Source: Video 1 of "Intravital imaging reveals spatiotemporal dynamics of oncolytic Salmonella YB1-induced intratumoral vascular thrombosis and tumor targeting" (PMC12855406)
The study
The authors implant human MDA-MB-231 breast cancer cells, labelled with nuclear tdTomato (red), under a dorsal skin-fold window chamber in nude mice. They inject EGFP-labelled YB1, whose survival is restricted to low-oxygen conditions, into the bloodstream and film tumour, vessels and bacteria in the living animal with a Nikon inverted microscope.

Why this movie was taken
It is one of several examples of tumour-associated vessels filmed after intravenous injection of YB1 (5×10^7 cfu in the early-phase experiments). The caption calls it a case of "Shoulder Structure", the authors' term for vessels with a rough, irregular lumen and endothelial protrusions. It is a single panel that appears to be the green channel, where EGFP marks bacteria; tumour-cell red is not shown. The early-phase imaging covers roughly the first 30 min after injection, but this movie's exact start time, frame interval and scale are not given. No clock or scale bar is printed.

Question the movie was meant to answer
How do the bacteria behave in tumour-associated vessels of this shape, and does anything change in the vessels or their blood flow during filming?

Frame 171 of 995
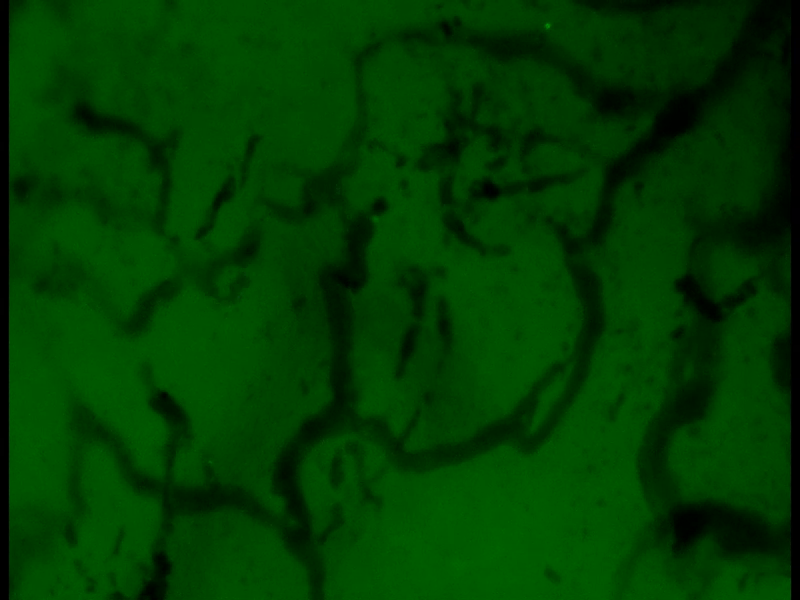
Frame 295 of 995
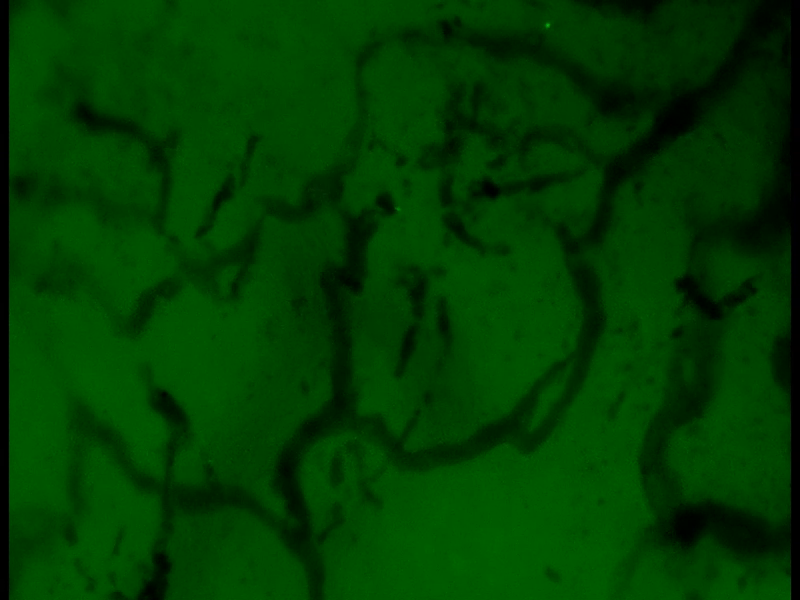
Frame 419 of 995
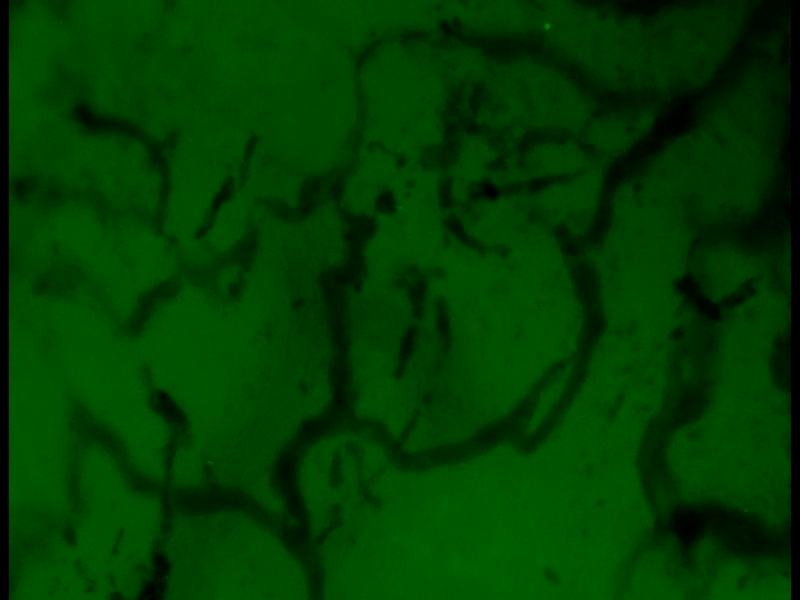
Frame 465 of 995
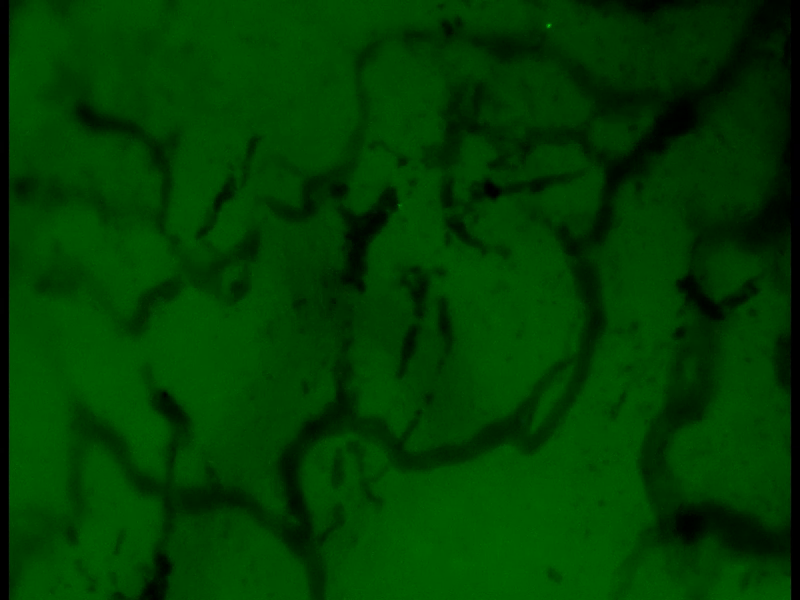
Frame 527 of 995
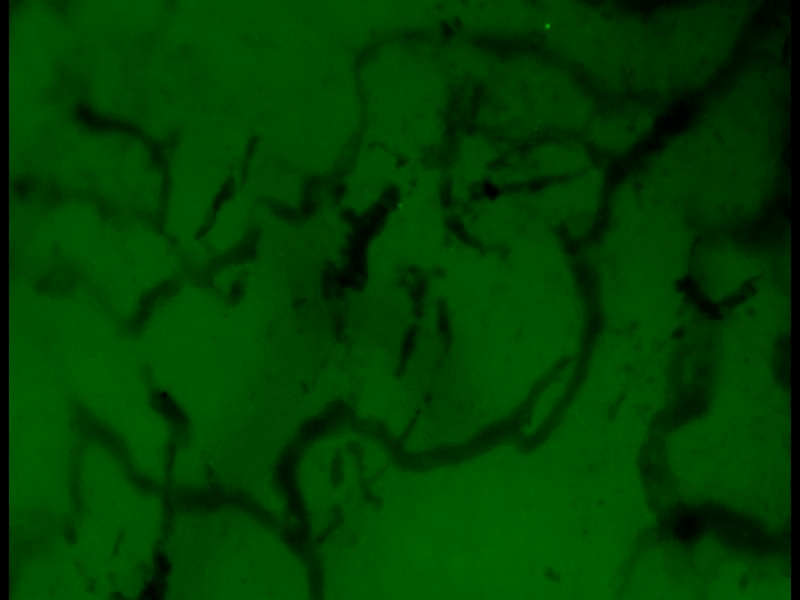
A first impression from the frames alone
A perfused tumour vessel plugs at its far end, becomes a one-way red-cell filter and does not recover. Seen: a small dark patch at the upper tip rounds up and darkens from about frame 115 while the column below is still full. The lower stretch pales near 440 to 465, refills by about 489, empties again from about 495, and is nearly clear by 565. Red-cell features move upward throughout, ever more slowly, and the top mass becomes darker than the flowing column was. Inference: resistance rises at the outlet, plasma seeps on, red cells are held back, and the slowed branch then draws fewer red cells. Established: red cells favour the faster branch at a junction. The refill shows that the failure was at first reversible. It was filmed soon after intravenous Salmonella, so early clotting triggered by bacteria or inflammation is possible, but plain red-cell jamming fits as well.

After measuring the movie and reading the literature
Clogging tumour vessel seems to hold red cells
In one mouse tumour vessel filmed after bacteria were injected, the far end packed dark, probably with red cells, while the stretch feeding it lost nearly all its dark content and a few stragglers still crept forward ever more slowly, as if fluid kept seeping past a plug that let go once and then held to the end of the film.

Three tests this finding needs cannot be run on the film: labelled plasma, platelet and fibrin markers, and a vehicle control. The count is one vessel with two failures, and none of five other movies shows the whole sequence.

The film shows a small tumour vessel that rises from a loop and ends in an irregular tip. Blood appears dark against the green background. The observation holds. A patch at the tip grew more than threefold between frames 61 and 295 while the column below stayed full. At about frame 437 the upper segment darkened, and only then did a pale front enter from the junction below. From 421 to 473 the upper segment gained 923 absorbance units while the bend and lower column lost 988, balancing to about 10%. The simplest reading is that red cells moved up and were held. The plug then partly discharged and the column refilled by 489. A second failure began by 497: the lower column fell to background, and the mass rose to twice baseline, slipping about 10% by frame 995.

Sparse dark features kept moving toward the mass, slowing about tenfold. Something carried them, so fluid probably had an exit: through the plug, a side arm or a leaky wall. The film cannot say which. A black frame at 511 marks a short join between two clips; both failures begin before it.

Several measurements go against a tidy story. In the second failure the total rises by 1100-1200, and a control loop shifts by 12-15% at that time, so only one of two failures balances. The first plug let dark material go, so 'one-way' is wrong. 'Does not recover' holds only until the film ends; a neighbouring mass cleared. A bright spot, probably a bacterium, lodged at the tip, but the patch was already growing. Video 2 repeats the slowing and darkening, yet its feeding vessel darkened instead of emptying. Normal vessels in Video 4 show no trend.

The paper reports occlusion as thrombosis, and Supplementary Figure 1 shows stills of this very event. In what I read it does not describe the pale stretch, the release and refill, or the creep. The nearest opened work, a 1995 laser Doppler study, reported reversible red-cell flux changes in tumours and stated that plasma could keep flowing past a partial block. What is left as new is one filmed example. Clotting and red-cell jamming remain equally open, and causation by the bacteria is untested.

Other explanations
1. True thrombus as the outlet plug. For: authors' reading; bacterium-like spot at the tip; the second plug lasts. Against: no platelet or fibrin label; partial release of the first plug. Compatible with retention. About 40% as the cause of the block, with red-cell jamming or aggregation about 40%; untested either way.
2. Plasma leaking through a permeable wall, concentrating red cells with no fluid crossing the plug. For: tumour vessels leak (established). Against: the tip changes first and the first plug discharges. Not excluded; about 25% as the main fluid exit.
3. Upstream failure only (falling pressure difference or diversion at the junction). For: the parent loop stays dark and paling starts at the junction. Against: upper darkening starts before the pale front. About 15% as the primary event.
4. Focus, drift, bleaching or display. For: the control loop varies 12-15%. Against: opposite changes in adjacent regions and directional streaks. Under 3%.
5. Splice artefact. The join at 511 lies inside the second failure; the first failure and the onset of the second precede it. Under 2%.
6. Bleeding out of the vessel. The mass keeps vessel shape but swells into a wedge. About 5%.

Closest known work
Nearest opened paper: PMC2033835 (passages), laser Doppler in murine tumours. Over half of microregions change red-cell flux at least twofold in an hour, about 20% of changes reverse, and the authors state that in a reversible partial occlusion plasma perfusion could persist without erythrocyte flow. Same: the principle. Left as new: a direct film of one vessel packing, emptying upstream, releasing and packing again, after bacteria; not the idea.
PMC12855406 (source; opened): same event as stills, read as YB1-induced thrombosis; no red-cell kinetics.
PMC2858664 (opened, passages): clots and stasis within about a minute in tumour vessels after photodynamic treatment; no red-cell-poor column in the passages read.
PMC9800738 (opened, passages): ultrasound shutdown by focal disruption plus network flow changes.
PMC2724709 (opened, passages): Salmonella, tumour blood influx over hours; not single-vessel flow.
Not opened: PMC9130894 and PMC12920090 (bacterial tumour thrombosis), PMC10767057 (red-cell partition in vitro). Plasma-leakage models of tumour hematocrit were recalled and searched for without a direct hit.

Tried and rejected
A first 'tip' rectangle and the upper kymograph axis missed part of the tip patch; remeasured over y192-222, x370-412. The first drift test used a black frame; repeated. Frame-to-frame variation as a flow index for other vessels was too close to the static control, so flow in the parent loop was not measured. Speed before frame 440 could not be measured. Budget script failed on memory, rerun. Balance as proof of retention was rejected for the second failure (total rises, control shifts). The bright spot as trigger was rejected: the patch grows before the spot is clear there.

